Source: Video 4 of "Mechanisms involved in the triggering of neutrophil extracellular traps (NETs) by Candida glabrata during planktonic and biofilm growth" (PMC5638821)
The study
The authors co-culture neutrophils purified from human blood with C. glabrata, grown either as free (planktonic) cells or as biofilms, and study how the neutrophils respond and which cellular processes that response depends on.

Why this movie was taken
It shows neutrophils treated with cytochalasin D, a drug that disrupts actin, before being added to planktonic C. glabrata. The drug was chosen to test the role of phagocytosis. Neutrophils are pre-labelled with Calcein AM (green, retained by viable cells). The yeast carry no label and are seen only in brightfield; this species grows as small yeast (about 1-4 µm) and does not form hyphae. No DNA dye is mentioned for this movie. Single panel, brightfield and green fluorescence overlaid, one image per minute for 1 h, played at 5 frames per second. The stated objective is 40x; no scale bar or clock is visible in the frames supplied. There is no untreated control in this movie.

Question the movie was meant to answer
How do cytochalasin D-treated neutrophils and the yeast around them behave and interact over the hour?

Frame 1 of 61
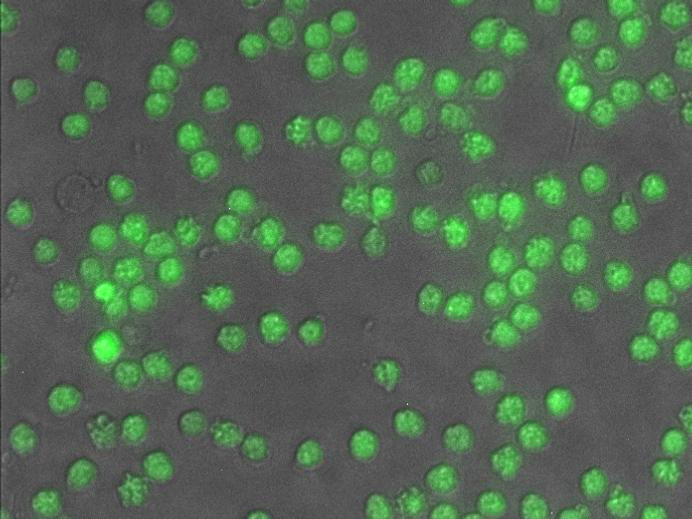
Human neutrophils normally hunt yeast by polymerising actin: a leading edge pulls the cell toward its target, and a phagocytic cup then wraps the yeast and draws it inside. Cytochalasin D caps the growing ends of actin filaments, so it should impair both crawling and engulfment. Surface receptors may still bind *C. glabrata*, and work elsewhere shows that neutrophils can also attack microbes by releasing granule contents or extracellular DNA traps. The experiment asks what contact and response remain when uptake is blocked.

At the start, nearly all the neutrophils are alive with intact membranes, since their esterases have cleaved Calcein AM and the cells still hold the product. Most are round, with no obvious leading edge or tail, as expected with actin disrupted, although freshly settled, unstimulated neutrophils can look similar. Several have knobbly outlines, and one carries a small unlabelled projection; these could be membrane blebs or attached yeast, and brightfield cannot separate them here. Free yeast are hard to identify with confidence. A pale, unlabelled round outline among the cells is possibly a neutrophil that has lost its dye. The few exceptionally bright cells probably loaded more Calcein or are more compact. Some neutrophils already touch, but one frame cannot distinguish adhesion from crowding as they settled.

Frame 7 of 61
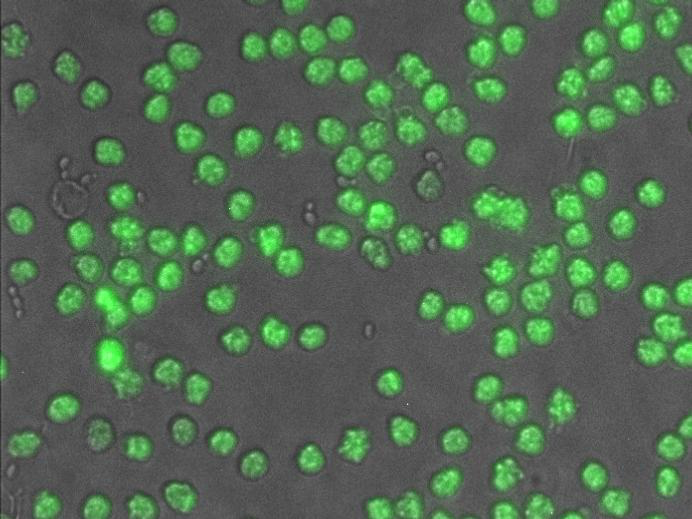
The treated neutrophils are not inert: over about six minutes many change outline repeatedly, pushing out knobs and pale rounded protrusions, then sometimes smoothing again. This minute-to-minute change favours blebs over attached yeast for many of the projections. Probably cytochalasin D has weakened the actin cortex, so internal pressure or remaining myosin tension pushes membrane outward at weak spots. Most cells stay near their starting places with no sustained leading edge, and the small shifts could be drift. The central pair presses into closer contact.

*C. glabrata* is now recognisable as small unlabelled ovals, singly or in short groups, partly because they have settled or come into focus. A group stays beside one dim neutrophil for several minutes without visible uptake. That fits blocked phagocytosis, but without a control it cannot prove it. That neutrophil was dim from the start, so the yeast need not have caused its low Calcein. Nearly all the others retain dye, showing no widespread membrane rupture.

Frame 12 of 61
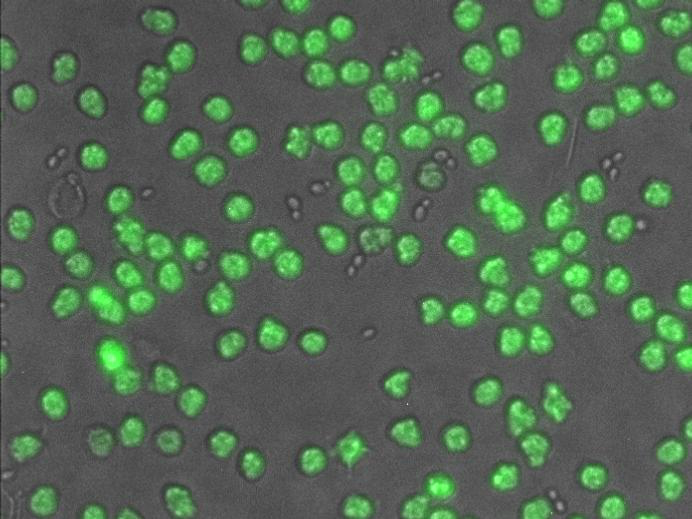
The treated neutrophils keep remodelling their surfaces but do not turn this into pursuit or uptake of yeast. Large pale blebs swell from cells in the upper cluster and are gone a minute or two later, while the cells keep their Calcein, so these are reversible bulges of intact cells. Bleb retraction usually needs a rebuilt actin-myosin cortex, so some contractile machinery probably still works despite the drug. One neutrophil in the lower centre changes from knobbly to star-shaped with tapered spikes; these could be retraction fibres or leftover protrusions, and no yeast is obvious beside it.

The *C. glabrata* group stays against the dim neutrophil, still outside it after about eleven minutes, which suggests adhesion without engulfment. By contrast, a yeast pair beside a brighter neutrophil shifts into open space, so proximity does not always mean binding. Yeast do not swim, so currents or neighbours' movements probably displaced it. The central neutrophil pair remains joined, with no yeast clearly visible between the two cells.

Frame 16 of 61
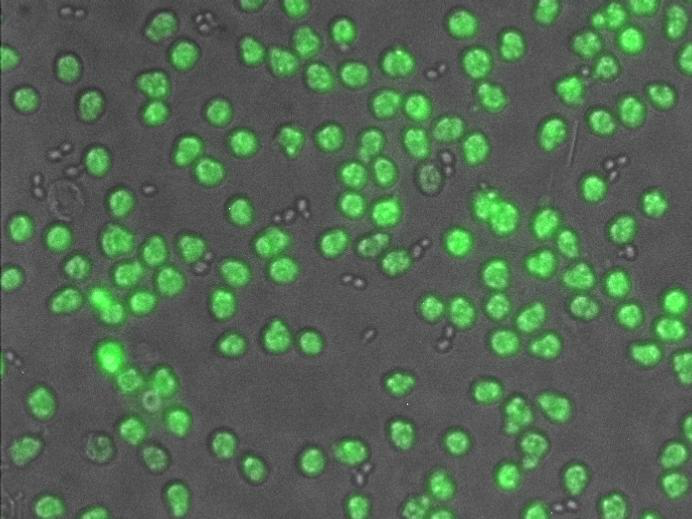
The neutrophils' surfaces are settling. The heavily blebbed cell in the upper cluster smooths into a round outline, and the star-shaped cell withdraws its spikes within a minute or two, becoming a lobed oval. The drug-treated cortex can therefore still pull membrane back in, and both cells keep their Calcein.

One neutrophil at lower left goes the other way for about two minutes: it turns angular and its already weak Calcein dims to a granular outline, then begins to return by the current frame. Dye that had leaked out would not come back, so this is probably a change of shape or focus in an intact cell, not lysis. No yeast is visible against it.

*C. glabrata* beside the dim neutrophil swings away, lies nearer a bright neighbour, then returns. I therefore withdraw my suggestion of firm adhesion: this is loose contact at best. Another yeast pair tumbles through open space and ends beside a neutrophil with no visible engulfment. More yeast groups now appear, probably settling or drifting in, so encounters look passive rather than the result of pursuit.

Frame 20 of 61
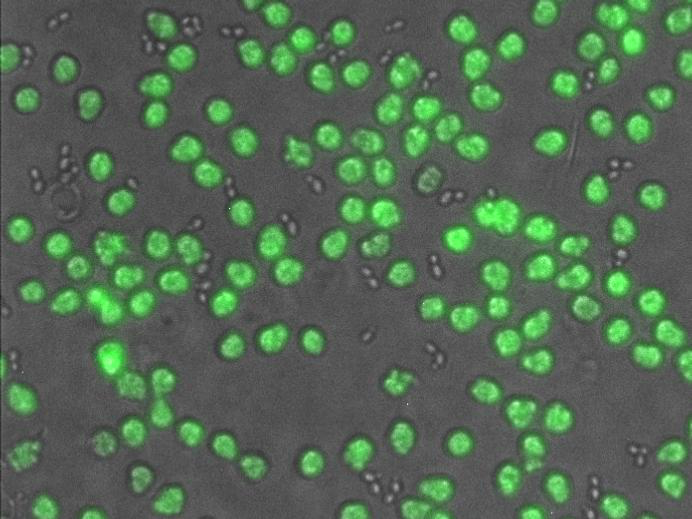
The neutrophils are still blebbing in independent cycles, so my note that their surfaces were settling was too general. One upper-cluster cell swells into a knobbly outline within about two minutes, then starts to smooth again, and a neutrophil at left has become knobbly with ragged edges. The star-shaped cell that had rounded up only puts out a small lobe. Each cell probably alternates between local cortex weakening and contractile repair, with no shared trigger and no consistent link to yeast contact.

The lower-left neutrophil that dimmed briefly has its weak Calcein fully back, which confirms that its membrane held.

More *C. glabrata* groups come into view, probably still settling. The yeast beside the dim neutrophil swing from one side of it to another, while a cluster of three stays in open space with no neutrophil approaching. I see no engulfment; contact remains loose and apparently passive.

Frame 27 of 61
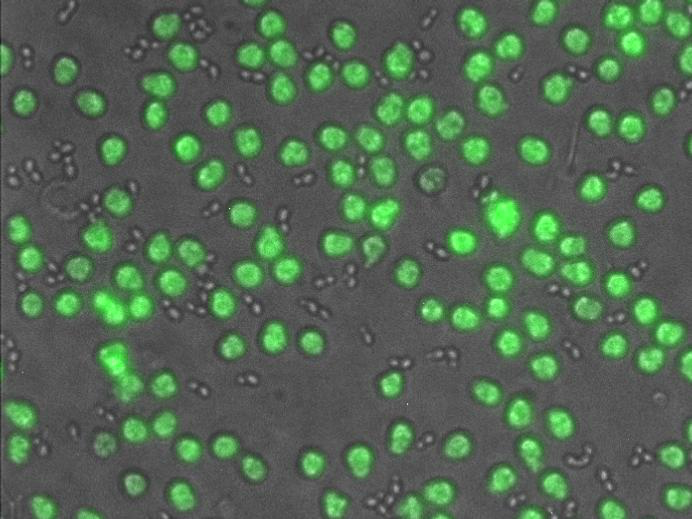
Many neutrophils have pulled in their protrusions and become smoother over these seven minutes, including the star-shaped cell, the spiky cell near the centre and a heavily lobed cell at left. All keep their Calcein, so this is probably cortical contraction in living cells. Given the earlier cycling, it may be only a pause.

The two very bright neutrophils have pressed into one compact mass; overlap or tight adhesion explains this without membrane fusion. The *C. glabrata* that lingered beside the dim neutrophil leave it and reach this mass, where one end stays close while the pair pivots from lying sideways to upright. That suggests a tether at the neutrophil surface, perhaps receptor binding, without uptake. Small beads there could be blebs or other yeast. The abandoned neutrophil remains dim but labelled.

The yeast are alive and budding: a single yeast that has sat alone in open space since the start now carries a clear daughter bud. Even so, free yeast nearly double in seven minutes while that one bud is still small, so settling or drift must supply most of them. Neutrophils still show no directed pursuit or clear engulfment.

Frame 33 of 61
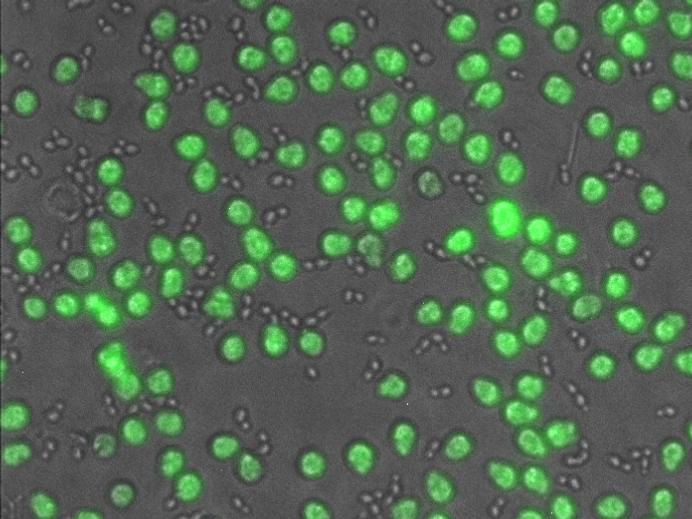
The neutrophils resume remodelling, so the smoothing was only a pause: a cell right of the central group goes from oval to pointed, and one touching yeast at left of centre becomes lobed. The dim central neutrophil draws in its small tail. Blebbing and contraction probably still alternate cell by cell, and Calcein retention argues against widespread rupture.

One neutrophil moves about a cell diameter toward the bright mass in six minutes while most neighbours hold place. It stays rounded, with no clear leading edge, so this could be weak residual crawling or passive rolling. Untreated neutrophils elsewhere crawl several times faster.

*C. glabrata* beside the bright mass now resolve as a short chain, its near end still close but outside. Some of the beads I could not identify were therefore probably yeast lit by the mass's glow. Persistent nearness fits a loose tether without engulfment. Free yeast keep accumulating, mostly in pairs and short chains, with no clear uptake.

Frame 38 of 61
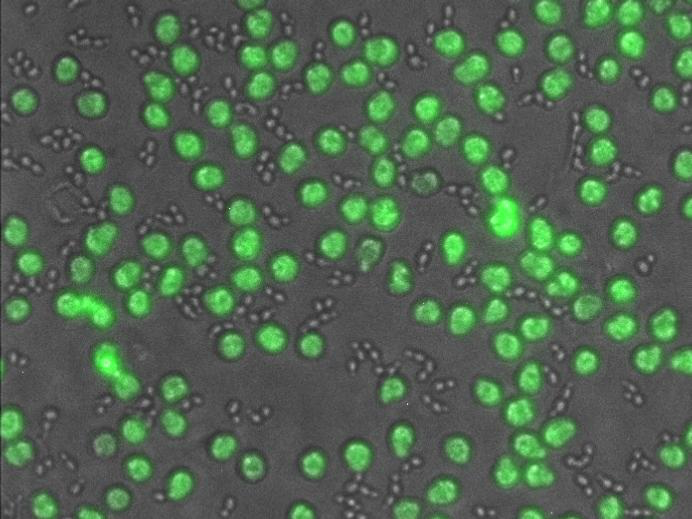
The neutrophil that was nearing the bright mass completes its approach: it covers a further two-thirds of a diameter in about three minutes, then stops against the mass, which stays put. Several other neutrophils scattered across the field shift by a similar amount toward the same side, while most neighbours hold place. That shared direction makes slow drift or rolling of loosely attached cells more likely than attraction to this mass, although weak residual crawling remains possible. A cleft now shows within the mass, supporting two pressed cells rather than fusion. At lower left, a bright cell also closes onto its neighbour.

The dim central neutrophil bursts into several pale lobes, then contracts within two minutes to a tapered oval, still weakly labelled. A lobed cell at upper left rounds up within a minute. Cortical contraction therefore still works in both.

*C. glabrata* chains keep filling open spaces, mostly by settling and drift, while budding lengthens some in place: the cluster of three in open space has put out new buds at its ends. The chain beside the bright mass remains outside, and I see no clear engulfment.

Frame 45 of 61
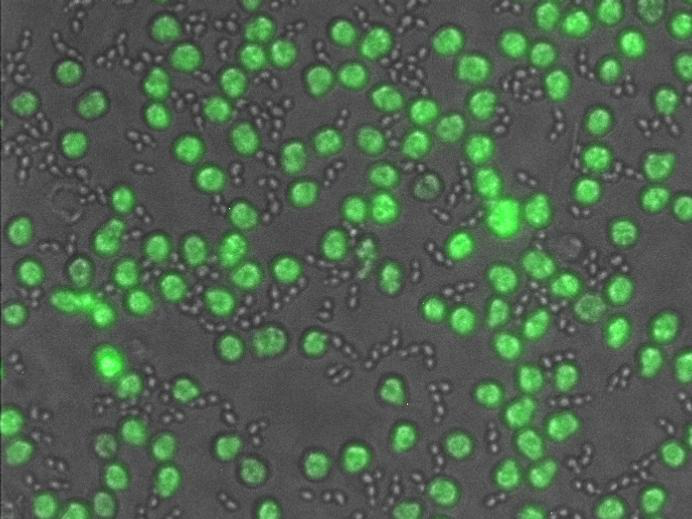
One neutrophil now loses membrane integrity, the first convincing death in the movie. The well-labelled cell to the lower right of the bright mass loses about half its Calcein within one minute and essentially all of it within about five, leaving a small, crumpled, unlabelled outline that does not recover by the current frame. Its neighbours keep their Calcein, so leakage through a permeable membrane explains this better than bleaching or focus. Lytic death is likely, but without a DNA dye I cannot tell whether it released a trap. Yeast settle beside it in the same minute that fading begins and none is clearly inside, so whether contact triggered the loss is unknown.

The neutrophil to the right of the bright mass, already its neighbour, presses against it for a couple of minutes and slides around its edge; the cell above stays attached. The dim central cell breaks into a beaded string of lobes, still weakly labelled, perhaps severe blebbing or early fragmentation.

*C. glabrata* keep accumulating freely; the chain beside the mass has moved away, so any tether was weak. I see no clear engulfment.

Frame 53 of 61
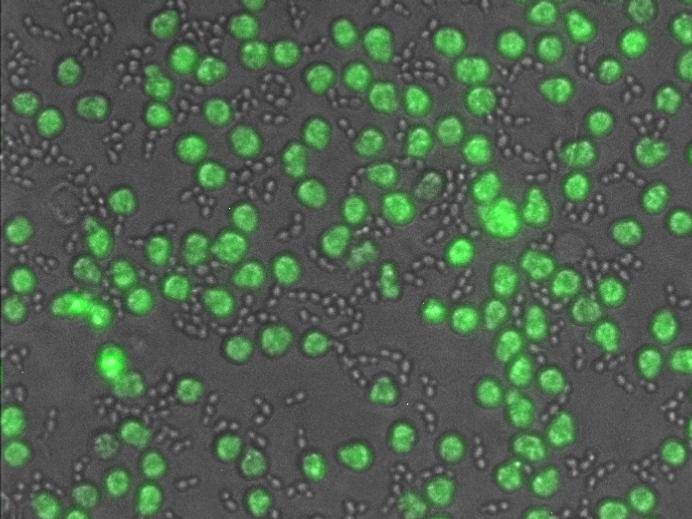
The dead neutrophil near the bright mass has smoothed and flattened into a pale disc about a third wider than the crumpled remnant it left, now roughly as broad as its living neighbours. It has not regained Calcein in eight minutes, which strengthens the case for lysis. The swelling fits a burst cell, perhaps with an unfolding nucleus, but unlabelled DNA cannot be identified. Most neighbours stay labelled, so lysis has not become general.

The dim central neutrophil gathers its beads into one weakly labelled body, breaks into lobes, then gathers again. This favours severe but reversible blebbing over the fragmentation I raised earlier. The cell above the bright mass stays attached; the one on its right tapers, pulls slightly away and returns.

At upper left, two neutrophils travel about a cell diameter while their neighbours hold position. One stays rounded; over some twenty minutes it has covered about two and a half diameters. Both move toward the same side, and neither has a clear leading edge, so rolling or drift fits at least as well as residual crawling.

*C. glabrata* form denser chains and patches, mainly by settling and drift, with budding too slow to explain it alone. One chain arches over a lower-central neutrophil without clear engulfment, so contact still does not lead to uptake.

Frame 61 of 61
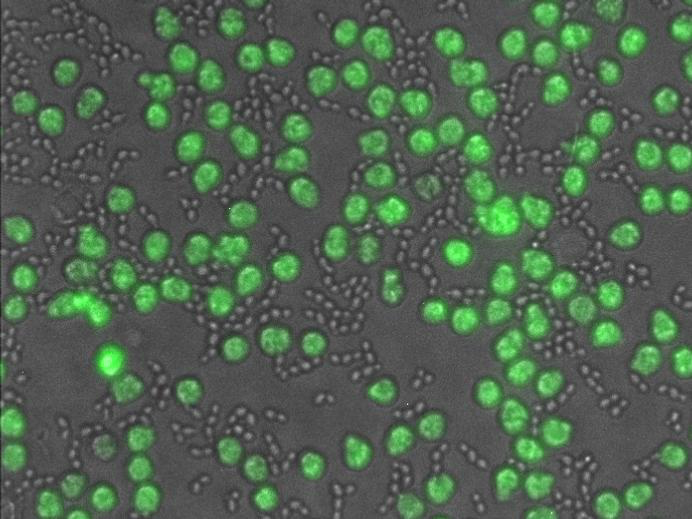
With actin disrupted, the neutrophils end the hour mostly alive and still active at their surfaces, but no engulfment of yeast is visible. The dim central cell gathers its lobes into one weakly labelled oval, and the neutrophil right of the bright mass puts out knobs, then rounds up while staying beside it. A neutrophil at lower right of centre travels just under a diameter in about five minutes, then stays near its neighbour. Weak crawling or passive rolling could both explain this, since it shows no clear leading edge.

The dead neutrophil remains a flat, fading disc without Calcein, and I see no comparable lysis spreading to its neighbours. Released DNA would be unlabelled, so traps cannot be excluded.

*C. glabrata* grow denser between the neutrophils, through settling, drift and some budding. The chain arching over the lower-central neutrophil breaks: one half leaves, while the end of the other rests against the cell's surface for a few minutes and is still beside it, outside, at the end. Touching without being drawn in fits blocked phagocytosis, but without a control the movie cannot attribute it to the drug.

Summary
Neutrophils normally use actin to crawl to yeast and wrap it in a phagocytic cup. Cytochalasin D caps growing actin filaments, so both should weaken. Over the hour, the treated neutrophils stayed mostly rounded, viable and near where they began. Their surfaces remained active: blebs and lobes formed and retracted within minutes, in independent cycles (strongly at 0-19 min, with a calmer spell near 26 min). Myosin tension acting on a weakened cortex is the probable cause.

*C. glabrata* became recognisable by about 6 min and was dense by 44-60 min; the yeast countable between neutrophils rose about sevenfold from 19 to 60 min. Single yeast visibly budded, so they were alive, but one bud was still smaller than its mother some 15 min after it appeared; settling and drift therefore supplied most of the rise. Yeast swung, tumbled and drifted against neutrophils, so contacts were loose. Two bright neutrophils, touching from the first minutes, packed into one mass by 26 min, and a third settled against it by about 36 min. One neutrophil beside it lost its Calcein at about 38-43 min and flattened into a pale disc, probably lysed.

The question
Partly answered. The treated neutrophils kept their Calcein and blebbed reversibly. Most moved less than one cell diameter in twenty minutes; a few covered two to nearly three, without a clear leading edge or pursuit of yeast. Yeast met them passively; pairs and chains touched, pivoted and usually left, or stayed alongside (frames 12-61), and I saw no clear engulfment even when yeast were crowded (frames 45-61). This fits blocked phagocytosis. This movie has no untreated control. In the paper's untreated movie (Supplementary Video 1, imaged from 30 min of co-culture at lower magnification), neutrophils are elongated, crawl several times faster and many hold yeast-sized dark inclusions, which I do not see here. That supports the drug as the cause, but the two are not matched, and small yeast hidden over or under a bright cell could be missed. Apart from one probable lysis (frames 39-45), death did not spread. Without a DNA dye, traps can be neither shown nor excluded.

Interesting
1. Blebs retract within minutes despite the drug (frames 7-20, 53). Residual actin and myosin may still repair the cortex. I am confident of the cycling, less so of the mechanism. Test: vary the dose, inhibit myosin with para-nitroblebbistatin, image F-actin, and include drug-treated neutrophils without yeast.

2. From about 20 min, every neutrophil that moves more than a diameter goes toward the same side of the field, including the one that settles against the bright mass, while most cells hold place. Slow flow rolling loosely attached cells is the simplest reading, although the free yeast show no matching net drift; weak crawling along a shared signal, such as leukotriene B4, is the alternative. I am confident of the shared direction, not of its cause. Test: add inert beads as flow tracers, block leukotriene B4 receptors or β2 integrins, and omit yeast.

3. One neutrophil loses half its Calcein within a minute and all of it within about five, then its remnant widens by about a third (frames 38-53) while neighbours stay labelled. This is a cell-specific lytic death. In neutrophils driven to release traps by PMA, chromatin swells and the cell rounds before the membrane ruptures (PMC6138659); here no swelling was visible before the dye left, so trap release is possible but not favoured. Yeast settled beside it in the minute fading began, so a trigger by contact is untested. Test: add a membrane-impermeable DNA dye, stain for elastase and citrullinated histone, and compare cultures with and without yeast and drug.

